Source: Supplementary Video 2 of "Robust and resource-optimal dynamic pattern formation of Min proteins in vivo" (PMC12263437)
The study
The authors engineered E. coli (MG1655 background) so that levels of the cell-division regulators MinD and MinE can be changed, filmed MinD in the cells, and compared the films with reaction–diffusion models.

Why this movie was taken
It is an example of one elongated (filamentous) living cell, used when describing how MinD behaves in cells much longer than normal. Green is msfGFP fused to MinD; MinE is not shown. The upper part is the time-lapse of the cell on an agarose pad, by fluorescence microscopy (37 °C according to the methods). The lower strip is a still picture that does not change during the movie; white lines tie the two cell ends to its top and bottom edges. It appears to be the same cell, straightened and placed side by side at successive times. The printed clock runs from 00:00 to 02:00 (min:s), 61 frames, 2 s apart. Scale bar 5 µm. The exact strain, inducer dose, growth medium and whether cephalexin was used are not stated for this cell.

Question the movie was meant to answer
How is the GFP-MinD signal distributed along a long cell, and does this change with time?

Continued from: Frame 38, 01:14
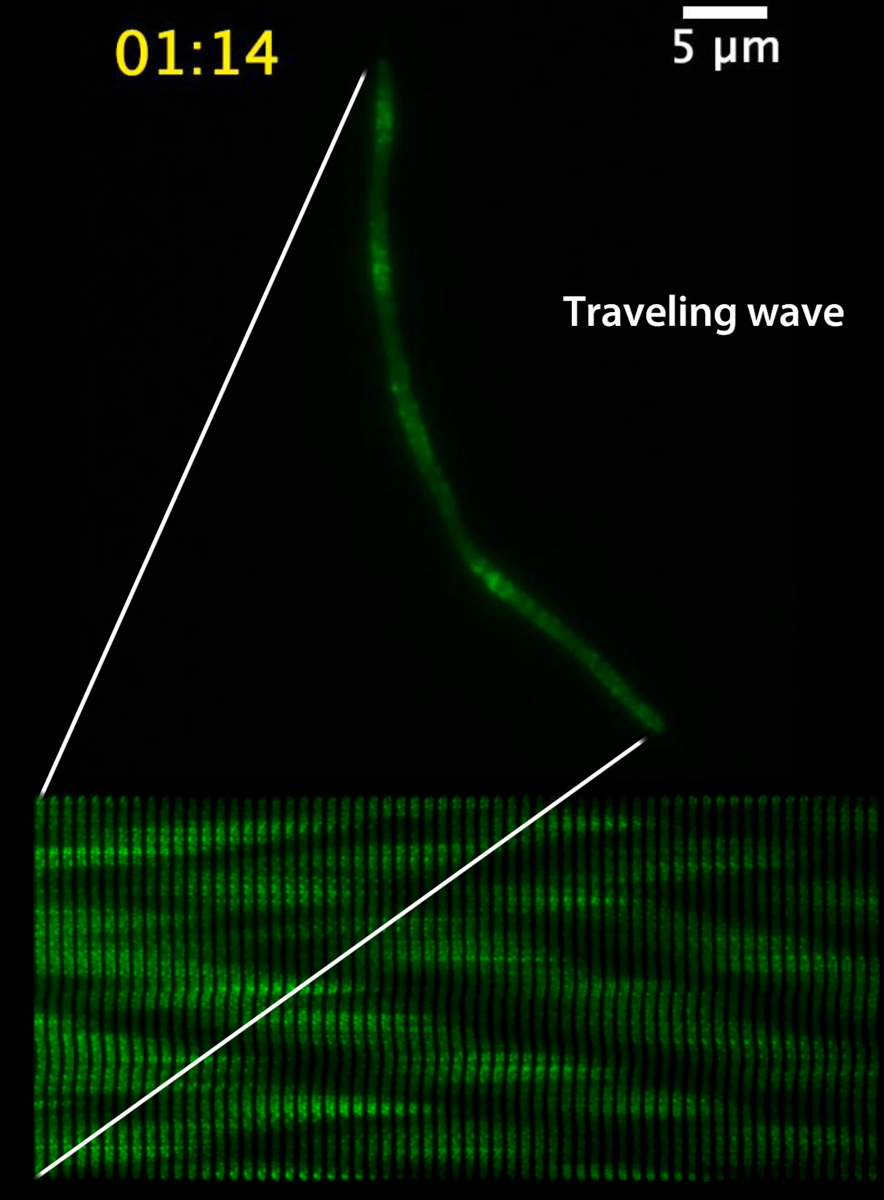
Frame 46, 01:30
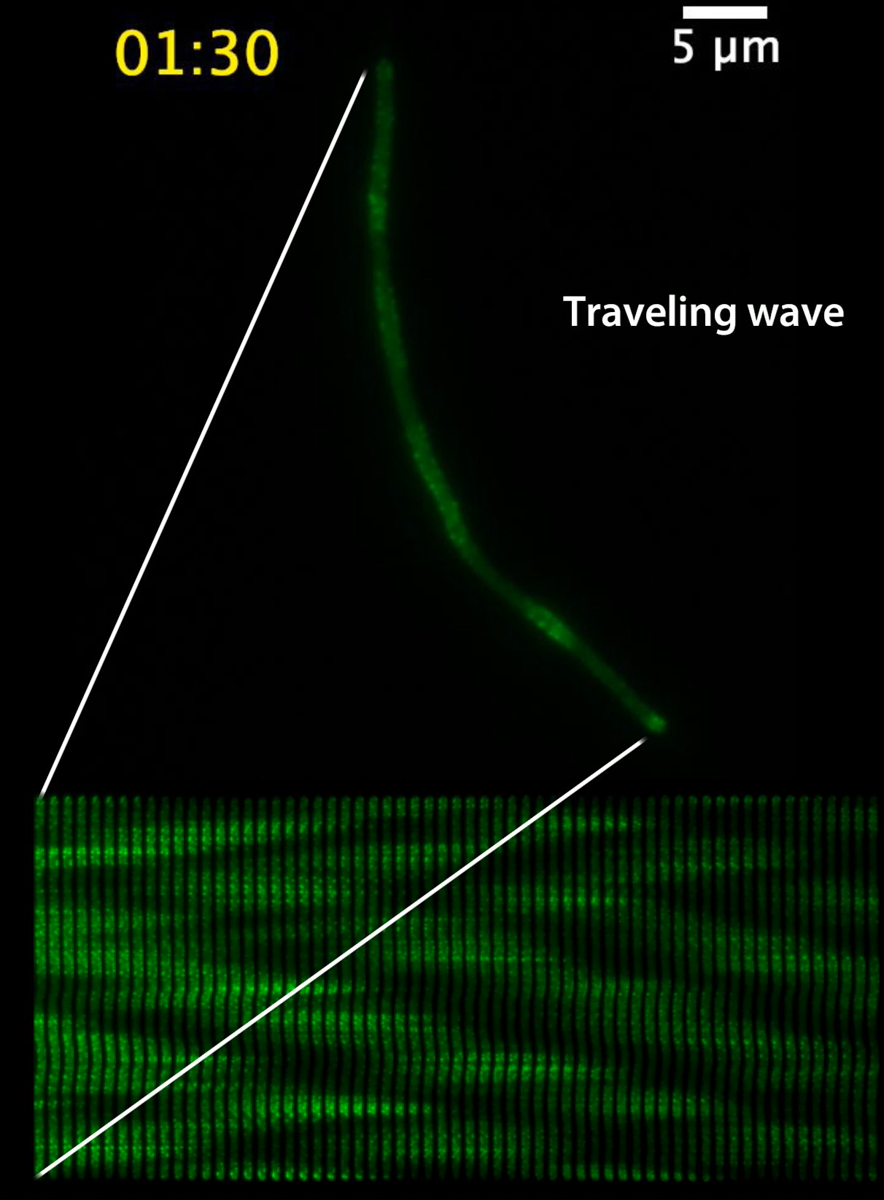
MinD completes another handover in the half beyond mid-cell. The compact core, bright at 01:14, shrinks in place and is almost gone by 01:24, while MinD in the dim stretch ahead concentrates into a zone 4-5 µm closer to the pole. The membrane on either side empties, leaving a bright polar cap. Behind, the source zone loses 2-3 µm of its rear by 01:20 and then holds that edge, while MinD binds 5-6 µm ahead of it, filling the old gap; the place the compact core leaves becomes the new gap. The front again advances in steps.

In the opposite half, both patches narrow to spots that are almost gone by 01:28; one new patch forms 3-4 µm nearer that pole. Weak MinD refills the membrane behind it, so another zone is probably nucleating between the diverging halves.

The compact zone plus polar spot closely recalls 00:44-00:46, about 45 s earlier, in line with the cycle length guessed at 01:14. MinE-driven release and rebinding remain the likely mechanism.

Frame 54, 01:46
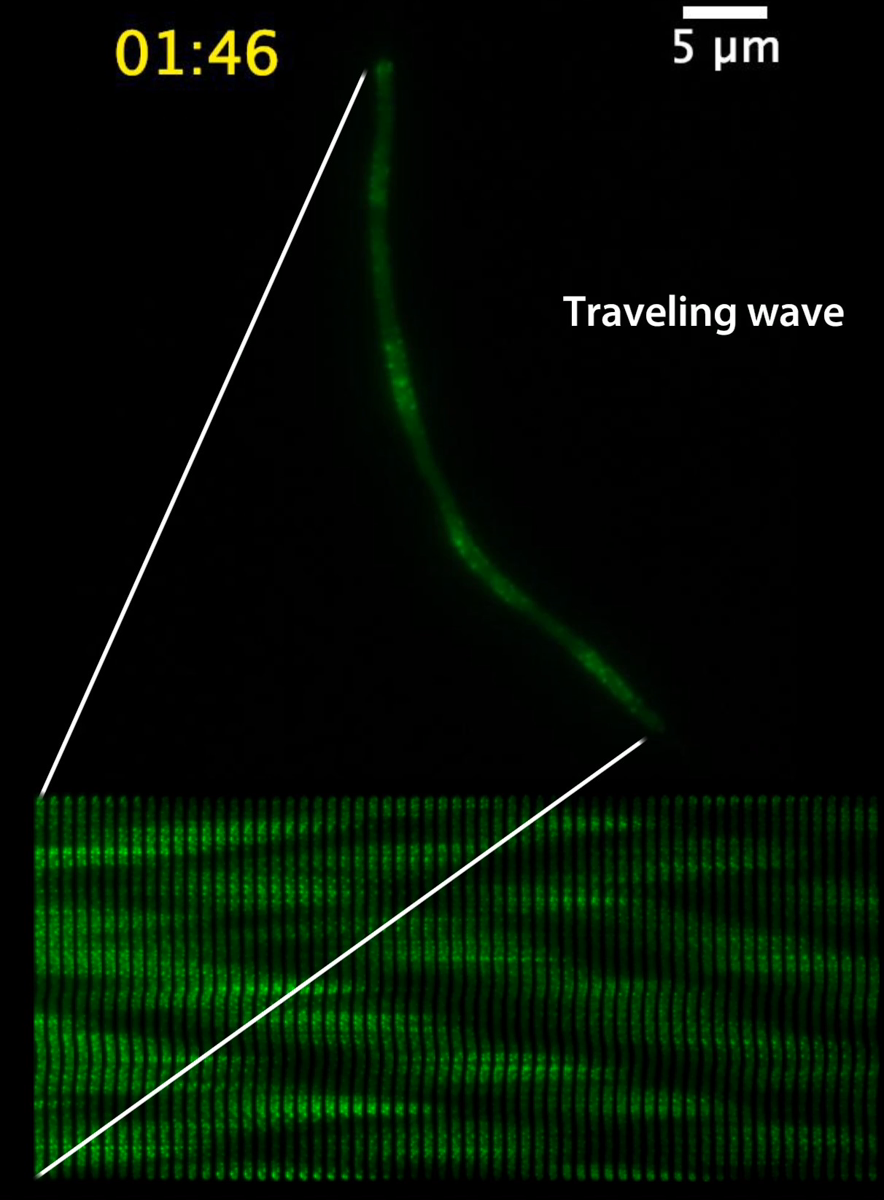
MinD repeats the 00:58 handover. In the half beyond mid-cell, the compact zone fades by about 01:38-01:42 while MinD binds between it and the pole. By 01:44-01:46 this dim stretch has resolved into a zone about 4 µm closer to the pole, and the polar cap has emptied. Behind it, the former source zone extends 4-5 µm forward and loses about 6 µm at its rear, so its rear edge, stalled at 01:30, is moving again.

Weak MinD between the halves has condensed into a speckled zone 5-6 µm long, centred about 4 µm short of mid-cell, supporting the nucleation guess. The membrane on both sides of it empties, so MinD released there may be feeding it. In the opposite half, the patch hardly moves: after filling out slightly toward the pole it loses MinD, first from its inner side, and dims, while MinD forms a faint cap at the pole.

The return of a zone between the halves and a MinD-poor pole 46-48 s after they were last seen, at 00:58-01:00, supports a cycle of 45-50 s, despite gradual dimming that is probably bleaching. Unseen MinE probably sets this delay.

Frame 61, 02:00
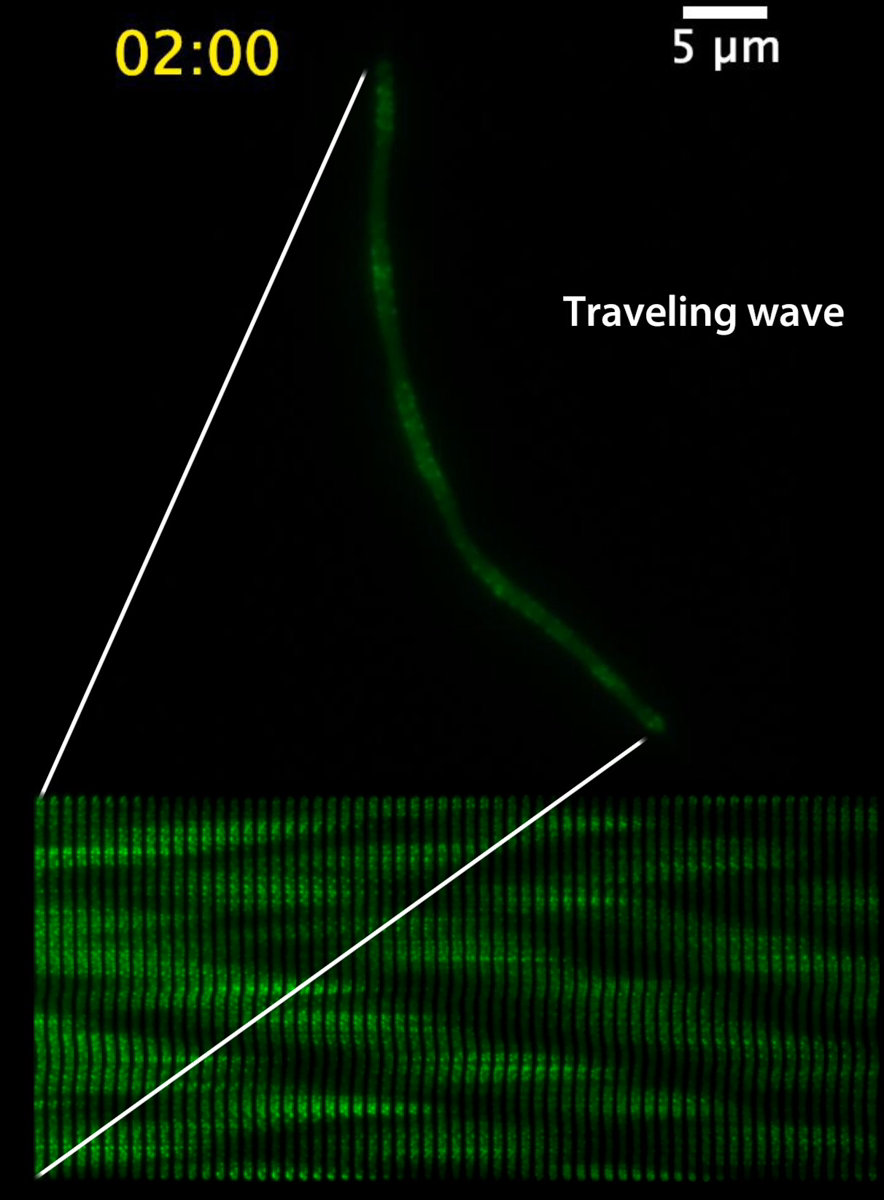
The zone just short of mid-cell again feeds MinD toward both poles. It loses 2-3 µm from the side facing the opposite half, keeping a narrow bright core at about 01:52, and MinD binds about 4 µm ahead of it, across mid-cell, filling much of the gap. On its other side, MinD builds a separate patch in formerly poor membrane, and the patch nearest the opposite pole is replaced by one about 4 µm closer to it.

Beyond mid-cell, the next zone loses 3-4 µm at its rear while MinD spreads dimly ahead. The compact zone there thins to a small patch and the emptied pole refills. This recalls 01:14-01:16, about 45 s earlier, so both comparisons support a cycle of 45-50 s. Several zones are now about 10 µm apart, giving roughly 0.2 µm/s, close to the speed seen at 00:32.

MinD thus forms waves that diverge from a stretch several micrometres to one side of mid-cell, probably through MinE-delayed release and local rebinding. Every part of the filament has been MinD-rich at some point, so division inhibition may be spread along it, though MinC and FtsZ are unseen.

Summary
MinD cycles between membrane and cytosol: from other work, MinD-ATP binds the membrane cooperatively, and MinE triggers its hydrolysis and release. In this roughly 45 µm filament, that cycle keeps several MinD zones active at once. At 00:00 unequal zones already alternate with MinD-poor membrane. By 00:14 the mid-cell gap is moving toward one pole while the long zone behind it starts to divide, and by 00:32 zones in the two halves travel apart. MinD advances in steps in both halves, with a new patch forming about 3-5 µm ahead while the old one shrinks and disappears (00:46, 00:58). Weak binding between the halves becomes a fresh zone by 00:58, which feeds both sides by 01:14; another zone follows by 01:46 and behaves similarly by 02:00. Similar patterns return after 45-50 s, with zones about 8-11 µm apart advancing at roughly 0.2 µm/s. Overall signal halves, probably by bleaching. Local release and rebinding, delayed by unseen MinE, probably drive the pattern, since bound MinD does not move as a block.

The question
MinD is distributed in several zones along the filament, separated by poorer membrane, and this distribution changes continually. The zones travel outward toward both poles, from a stretch several micrometres to one side of mid-cell, rather than staying fixed or simply alternating in place as they do in the paper's standing-wave cell. The movie answers this clearly for this cell: 00:14-00:32 shows the gap moving, 00:46-00:58 the handovers, and 00:58-01:14 and 01:46-02:00 new zones feeding both halves. The sloping bands in the still strip agree. Regularity is answered only partly, because two minutes covers under three cycles and motion is stepwise. One cell without labelled MinE cannot show how common this behaviour is or what causes it.

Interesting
First, MinD zones often stall and shrink while a patch forms ahead, so the wave may be partly standing, although outward motion clearly dominates in both halves. I am confident of the steps, less of the cause. In artificial cells, the balance of MinD binding and release selects travelling or standing waves (PMC9177070), so a mixture is plausible. Imaging labelled MinE with MinD at shorter intervals, and photoactivating MinD in one zone, would test whether MinE stalls the edge and released MinD rebinds ahead.

Second, new zones arise repeatedly at about the same off-centre place, roughly 35-45% of the way along the filament. In earlier models and shorter cells, travelling waves ran from one pole to the other (PMC3854456), so an internal source is notable. It could be a lasting wave source or a leftover of earlier conditions; two nucleations, plus the early division of the long zone nearby, make the site suggestive only. Longer films of many filaments, and a local perturbation that does not rely on bleaching, such as optogenetic MinD release, could show whether the source persists or shifts.

Third, no site stays MinD-poor throughout, so travelling waves might inhibit division along the whole filament and help keep it long. This is speculative, because cephalexin or another division block could explain the length. Cycle-averaged MinD profiles alongside labelled FtsZ, compared with standing-wave cells, would test it.

